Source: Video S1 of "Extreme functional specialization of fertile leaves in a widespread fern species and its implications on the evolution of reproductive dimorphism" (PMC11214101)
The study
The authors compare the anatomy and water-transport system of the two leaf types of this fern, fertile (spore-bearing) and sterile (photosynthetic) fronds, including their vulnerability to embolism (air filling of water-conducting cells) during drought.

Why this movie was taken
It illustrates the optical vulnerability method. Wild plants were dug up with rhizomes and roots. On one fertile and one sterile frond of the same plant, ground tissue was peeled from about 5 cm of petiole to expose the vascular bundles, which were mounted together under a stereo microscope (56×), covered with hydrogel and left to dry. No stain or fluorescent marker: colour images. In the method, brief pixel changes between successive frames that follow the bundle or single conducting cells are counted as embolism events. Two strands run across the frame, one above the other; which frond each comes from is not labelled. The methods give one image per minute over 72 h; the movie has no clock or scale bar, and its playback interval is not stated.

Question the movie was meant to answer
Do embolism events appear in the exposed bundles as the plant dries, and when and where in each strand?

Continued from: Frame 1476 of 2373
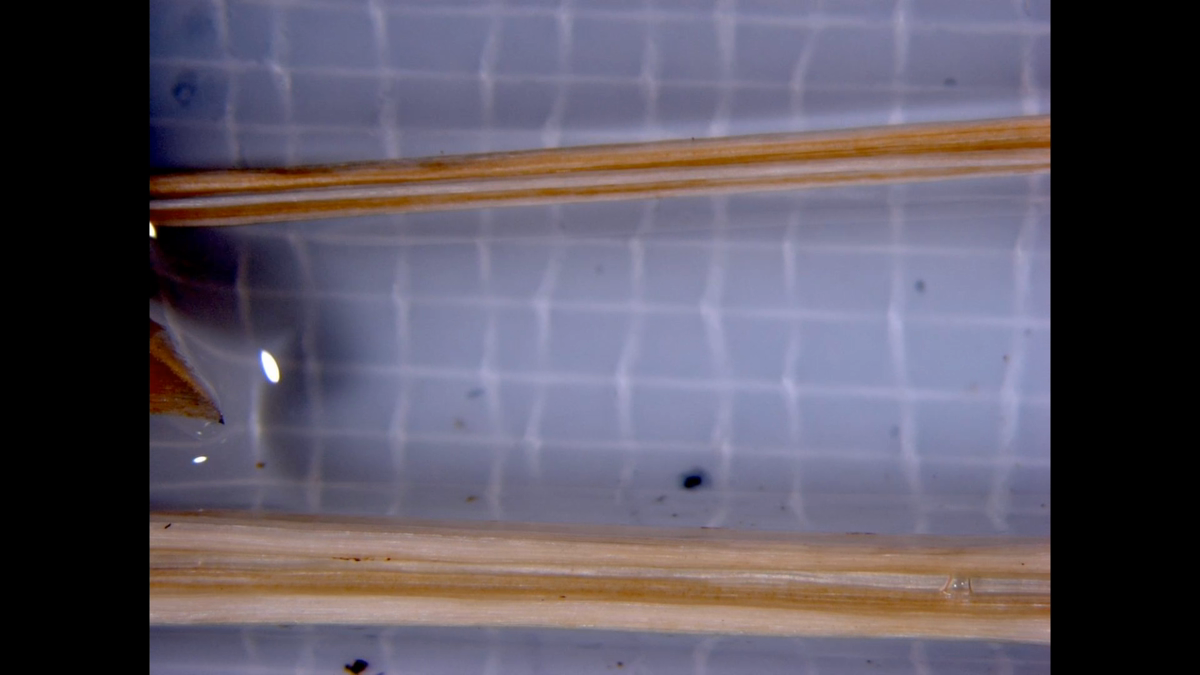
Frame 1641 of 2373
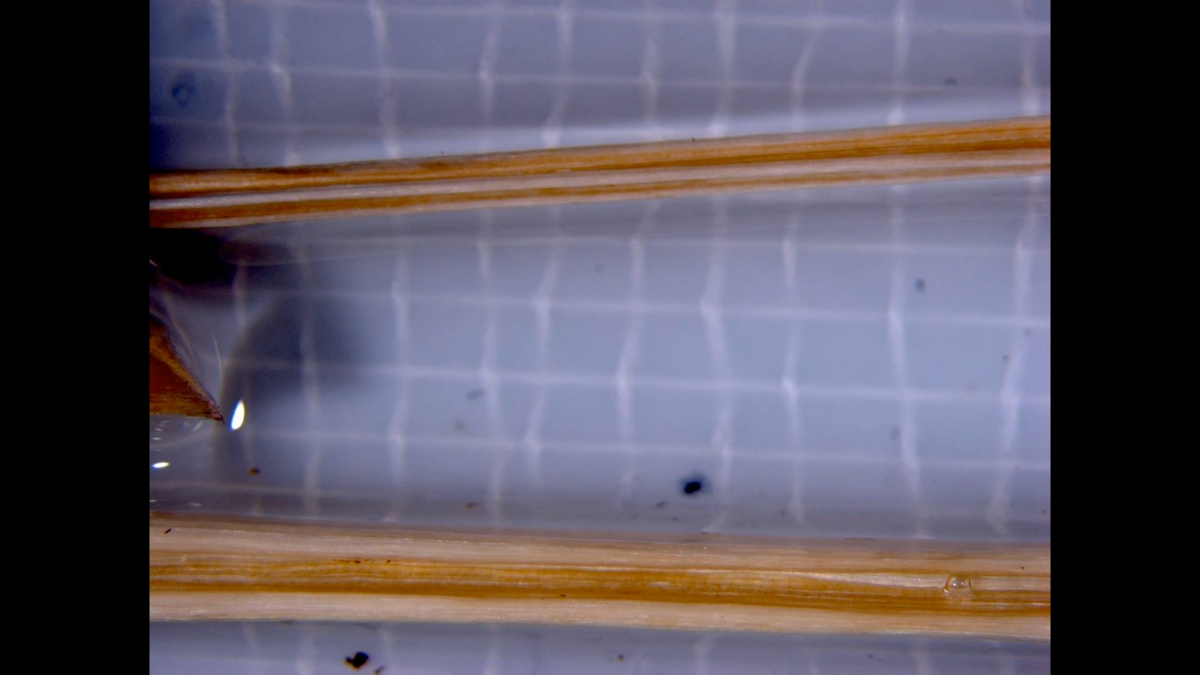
The lower bundle is still losing volume at much the same average pace, easing toward the end: it narrows by roughly another tenth, now mostly as its upper margin draws inward. Its parenchyma and phloem are probably still collapsing around the xylem.

The amber band in its groove widens and deepens, and several silvery lines there give way to brown, although some persist toward the bubble end. As soft cells flatten, they may trap less light-scattering air and let darker walls beneath show through; phenolic oxidation could add to the colour. This fading need not mean that emptied tracheids have refilled, because collapsing tissue changes how light reaches them.

At about frames 1553 and 1601, bright and dark streaks appear side by side along the groove as the tissue shifts, so they mark folding rather than air entry. The upper bundle hardly changes in width or pattern, as expected of tissue already largely contracted. Neither strand shows a clean embolism-like step here, but stable or folding outer tissue says little about whether its tracheids still hold water.

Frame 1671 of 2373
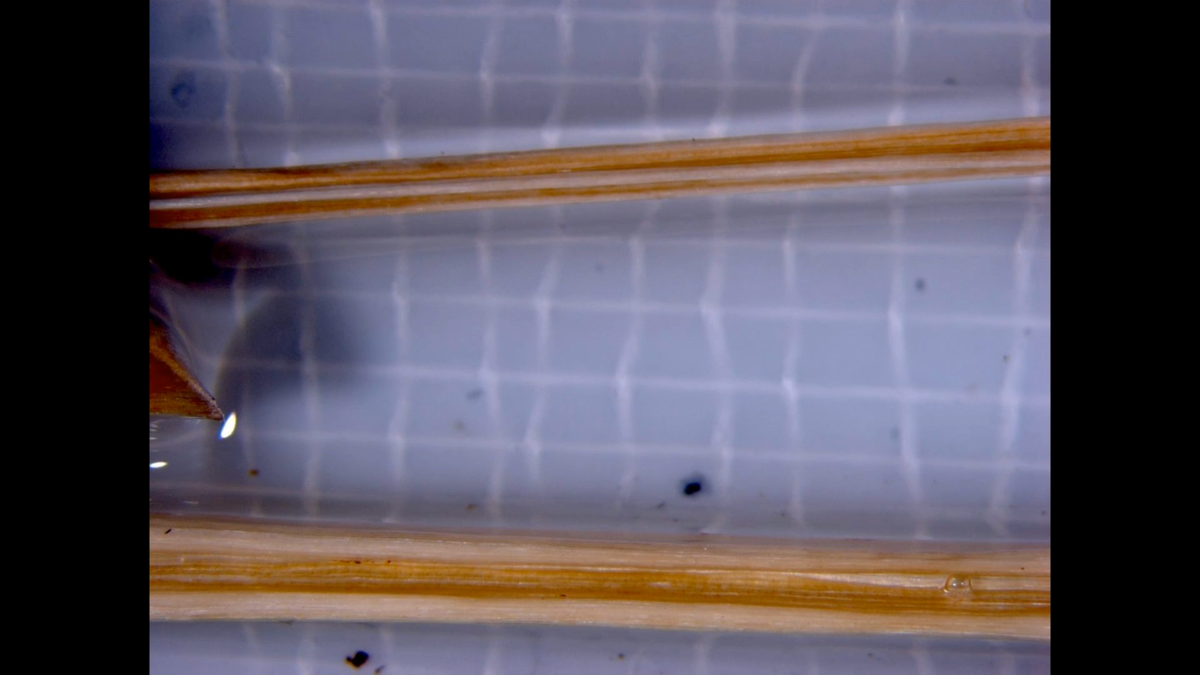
Neither bundle visibly changes its drying state over this short interval, and no discrete embolism appears. The lower strand keeps its amber groove, silvery lines and, within measurement error, its width. At its recent rate it would have narrowed by only about 1%, so its parenchyma and phloem may still be collapsing too slowly to see here. The upper strand holds its width and ridges, as expected of tissue that is already largely contracted.

Both strands briefly turn darker and redder, then paler, and then nearly recover, but the surrounding gel and background change with them, so this is an exposure or contrast shift rather than browning or air entry. An embolism would instead be confined to a tracheid and would normally persist as the plant dries. The shift also makes my earlier colour-based evidence for phenolic oxidation less secure; the narrowing, which does not depend on brightness, remains the stronger evidence of water loss.

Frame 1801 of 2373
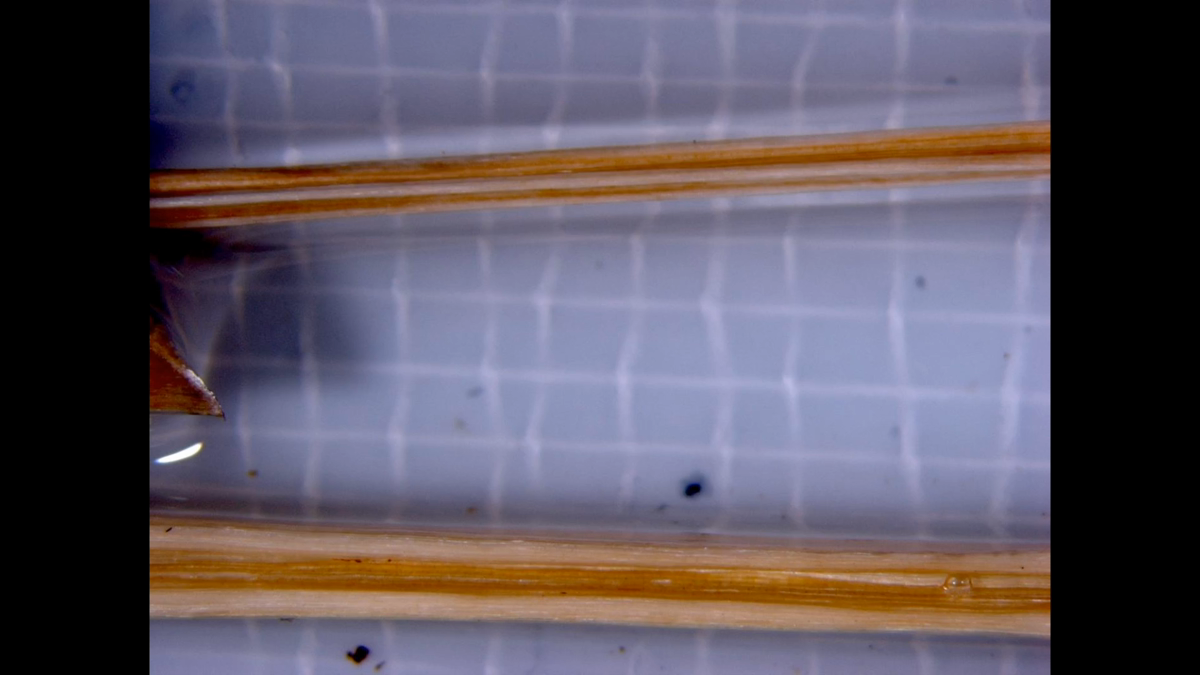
The lower bundle is still losing volume, but slowly. It narrows by about 2-4%, most visibly at the bubble end and mainly as its lower margin draws inward. That fits late collapse of the remaining parenchyma and phloem around the stiffer xylem. Its amber groove looks a little darker and more continuous, but after the recent exposure shifts I would not read this alone as browning.

The upper bundle's wider end dips between about frames 1705 and 1717. Both its margins and its inner streaks move together and its width does not change, so drying gel or the petiole has probably tugged it. This supports the view that its soft tissue was already largely contracted.

The largest changes lie outside the xylem: the gel surface beside the tissue fragment reshapes, and the fragment's edge whitens, probably as drying gel exposes it.

The silvery flecks in the lower groove mostly keep their places. Brief changes there near 1693-1701 pair bright and dark streaks as the tissue shifts, so they are not a clean embolism signature.

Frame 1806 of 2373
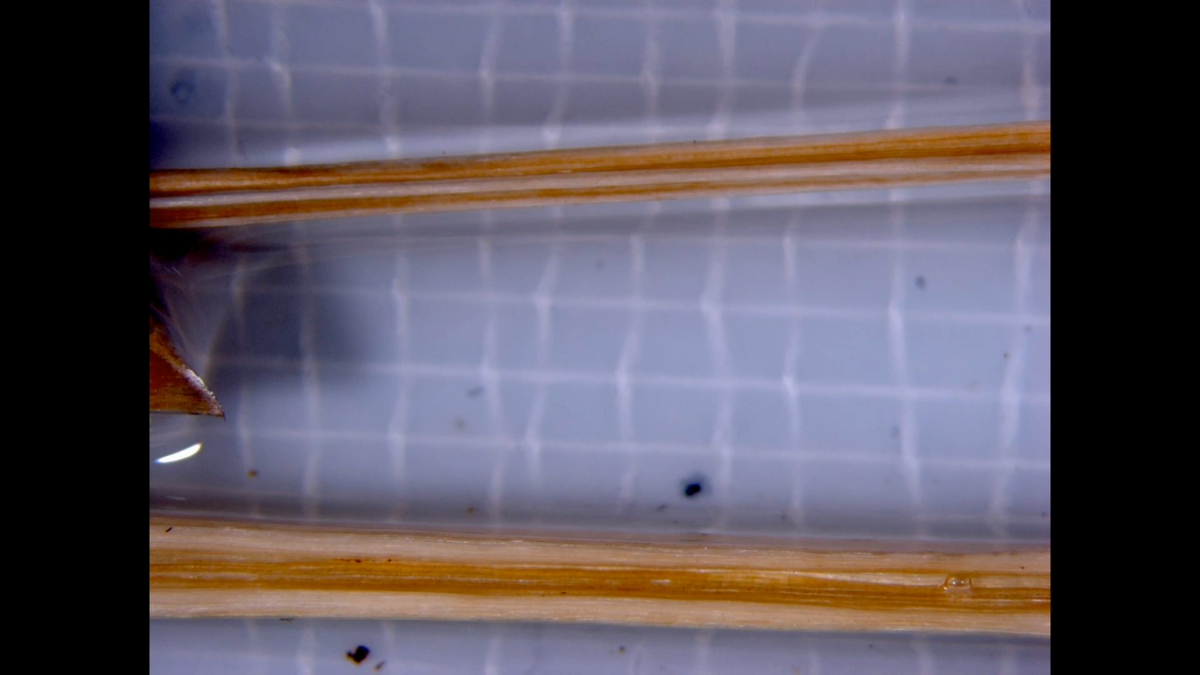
Neither bundle visibly changes its drying state over these five frames. The lower groove turns slightly paler, with fine light streaks a little clearer, but the upper strand, both flanks of the lower strand and the gel between them brighten by a similar amount at the same moment. A small change in lighting or exposure therefore explains the paling better than air entering tracheids, which should brighten only the conduits that emptied and their overlying tissue.

The lower bundle's margins stay in place and its width does not change, as expected over so short a time at its recent slow pace of shrinkage. Its amber core and pale flanks keep their arrangement, so the collapsed soft tissue around the xylem has probably not moved.

The upper bundle also keeps its width and ridges. No embolism-like step can be identified in either strand, although a weak one could be masked while the whole scene changes brightness.

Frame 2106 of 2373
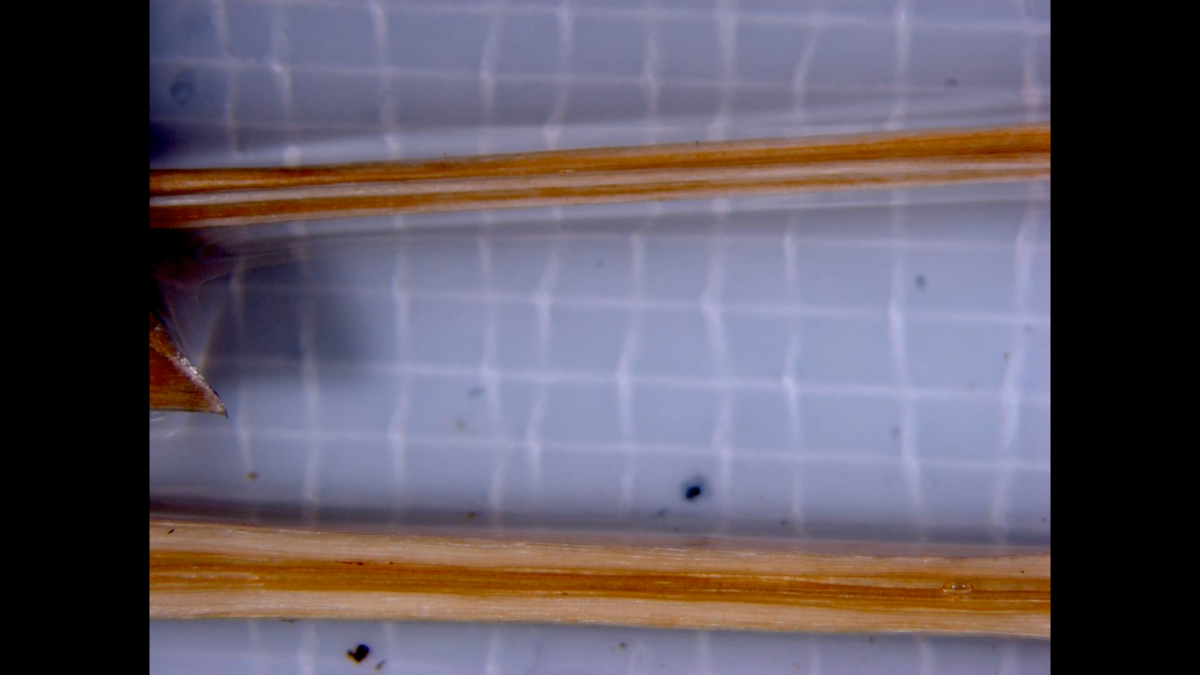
The lower bundle is drying very slowly and has almost stopped shrinking. It narrows by about 2-3% toward the bubble end, as its upper margin draws inward, and hardly at all elsewhere, so little compressible parenchyma and phloem may remain around the lignified xylem.

Its amber core darkens steadily through the interval and a browner line strengthens along it, while the gel beside it becomes no darker. The colour change is therefore probably real. Pigment forming in dead cells, or flattened tissue letting darker lignified walls show through, could both explain it; the movie cannot separate them. A thin bright line that appears along the upper margin near frame 1865 follows the strand's edge, where drying gel or surface tissue is the likelier source than a conduit.

The upper bundle keeps its width, and its position changes by no more than a slight dip. Neither strand shows a clean embolism-like step within it. By now emptied tracheids may simply be invisible beneath collapsed, opaque tissue. The vanished bright patch beside the tissue fragment was on the gel, outside the xylem.

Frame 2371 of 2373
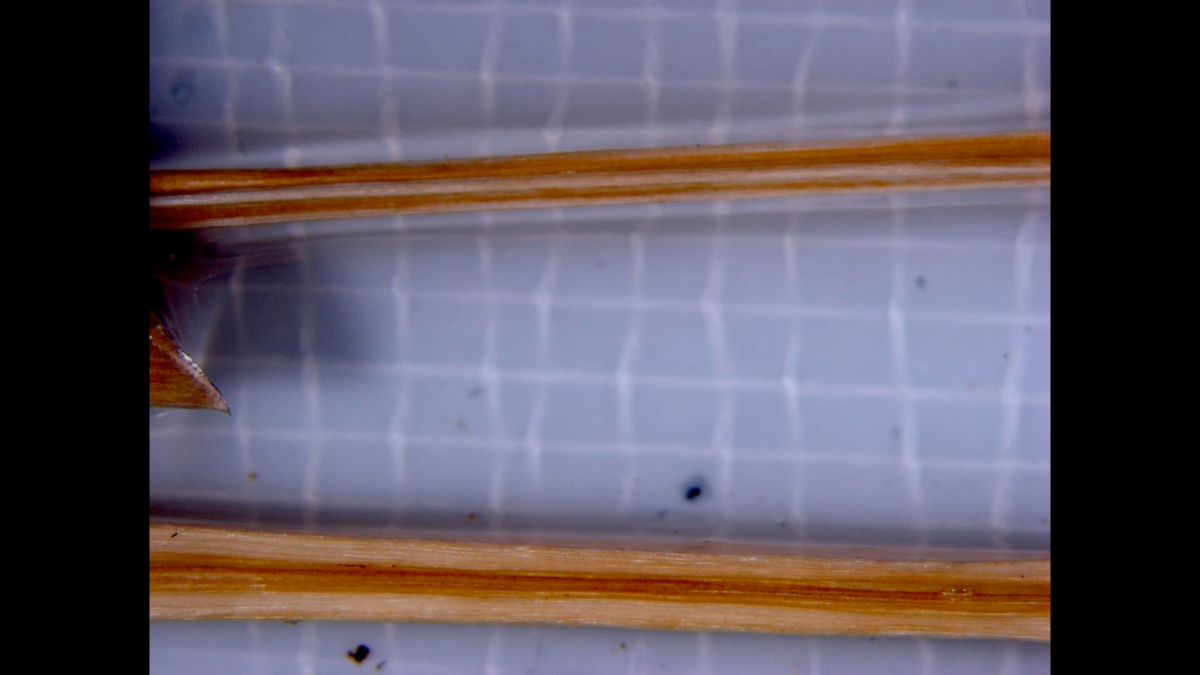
The lower bundle is nearly fully contracted, but its core keeps darkening and the strand makes a small late adjustment. The red-brown line along its groove becomes darker and more continuous gradually through the whole interval, while the gel background stays constant, so the darkening is probably in the tissue. Continued oxidation of phenolics in dead cells, or dried tissue folding tighter around lignified walls, could produce it. Such slow darkening is not the sudden step expected when a tracheid fills with air.

Between about frames 2337 and 2349 both margins and surface marks shift together, leaving the strand perhaps 2-3% narrower than at the start of the interval. Bright and dark streaks that appear in that step come with the movement, so they do not indicate embolism.

The upper bundle's wider end dips gradually, with both margins moving together and its width barely changing. That favours displacement by drying gel or petiole.

Across the movie, the upper strand's soft tissue dried first. The lower strand's sudden lengthwise brightenings came mostly before its own tissue collapsed, and the upper strand showed only a few. Without labels or water potentials, this does not show which frond's xylem is more vulnerable.

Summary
In each petiole bundle, dead, lignified tracheids carry water under tension, surrounded by living phloem and parenchyma. Drying raises the tension until air may cross pit membranes and empty tracheids, while the soft cells lose turgor and shrink. The movie shows changes that fit both processes. Times are frame numbers, because the playback interval is unknown, and time is probably missing at 45-49 and 161-165, where strands, bubbles and gel all jump at once.

- Frames 1-46: both bundles stay green while settling.
- Frames 46-166: the upper bundle's tissue pales, mostly across the two probable gaps.
- Frames 166-926: the upper strand's wider end narrows by about 40%. The lower strand pales, with little narrowing, and repeatedly shows sudden, lasting lengthwise brightenings.
- Frames 926-1300: these events dwindle, and the lower strand begins to narrow.
- Frames 1300-1671: the lower strand loses about a quarter of its width, and an amber core appears between pale flanks.
- Frames 1671-2371: contraction nearly stops, leaving the lower strand roughly 35-40% narrower than at the start, while its core keeps darkening.

After about frame 926 the upper strand probably rolled, so its width there is a poor measure of water loss.

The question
Embolism-like events do appear. In the lower strand, more than twenty bands brighten within about four frames and stay bright, between about 193 and 1149; the largest are at 361, 469 and 481. Most lie near the groove and in the middle of the strand, where the amber core later shows, and a few, including 481, in the flanks. Comparable sudden darkening is not seen there over this period. The upper strand shows only a few, at 309, 369-385 and 441; earlier ones could have fallen in the missing time. After about 1200, abrupt changes coincide with movement, with the margins or with lighting shifts, including the paling at 1801-1806, and cannot be counted.

These events match the method's criterion, but the movie cannot prove that each is an emptied tracheid. In another fern, drying also opens air-filled gaps between the stele and its endodermis (PMC8566288). In conifer branches, the optical method sees only the outermost 0.15-0.20 mm of xylem (PMC12223502), so deeper events could be missed. Vulnerability by frond type stays unanswered without labels and water potentials.

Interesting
1. Air appears to enter the lower strand before its tissue collapses. Most events precede its main narrowing after 1300. Conduits may fail while soft cells still hold volume, or air may first fill spaces in the sheath; moderate confidence. Simultaneous microCT would separate the two.

2. The thinner, upper strand dries first and shows few events. Its higher surface-to-volume ratio, frond type or gel coverage could explain the order; events may be hidden in the gaps or under opaque tissue. Test it with labelled, size-matched and position-swapped bundles, alongside water potential measurements.

3. Both strands develop amber bands between pale flanks. Shrinkage may expose pigmented or lignified walls, or dying cells may oxidise phenolics. The darkening is probably real, since the lower core darkens to the end while the gel background does not; its source is uncertain. Test with serial cross-sections, lignin staining and antioxidant-treated or oxygen-free controls.

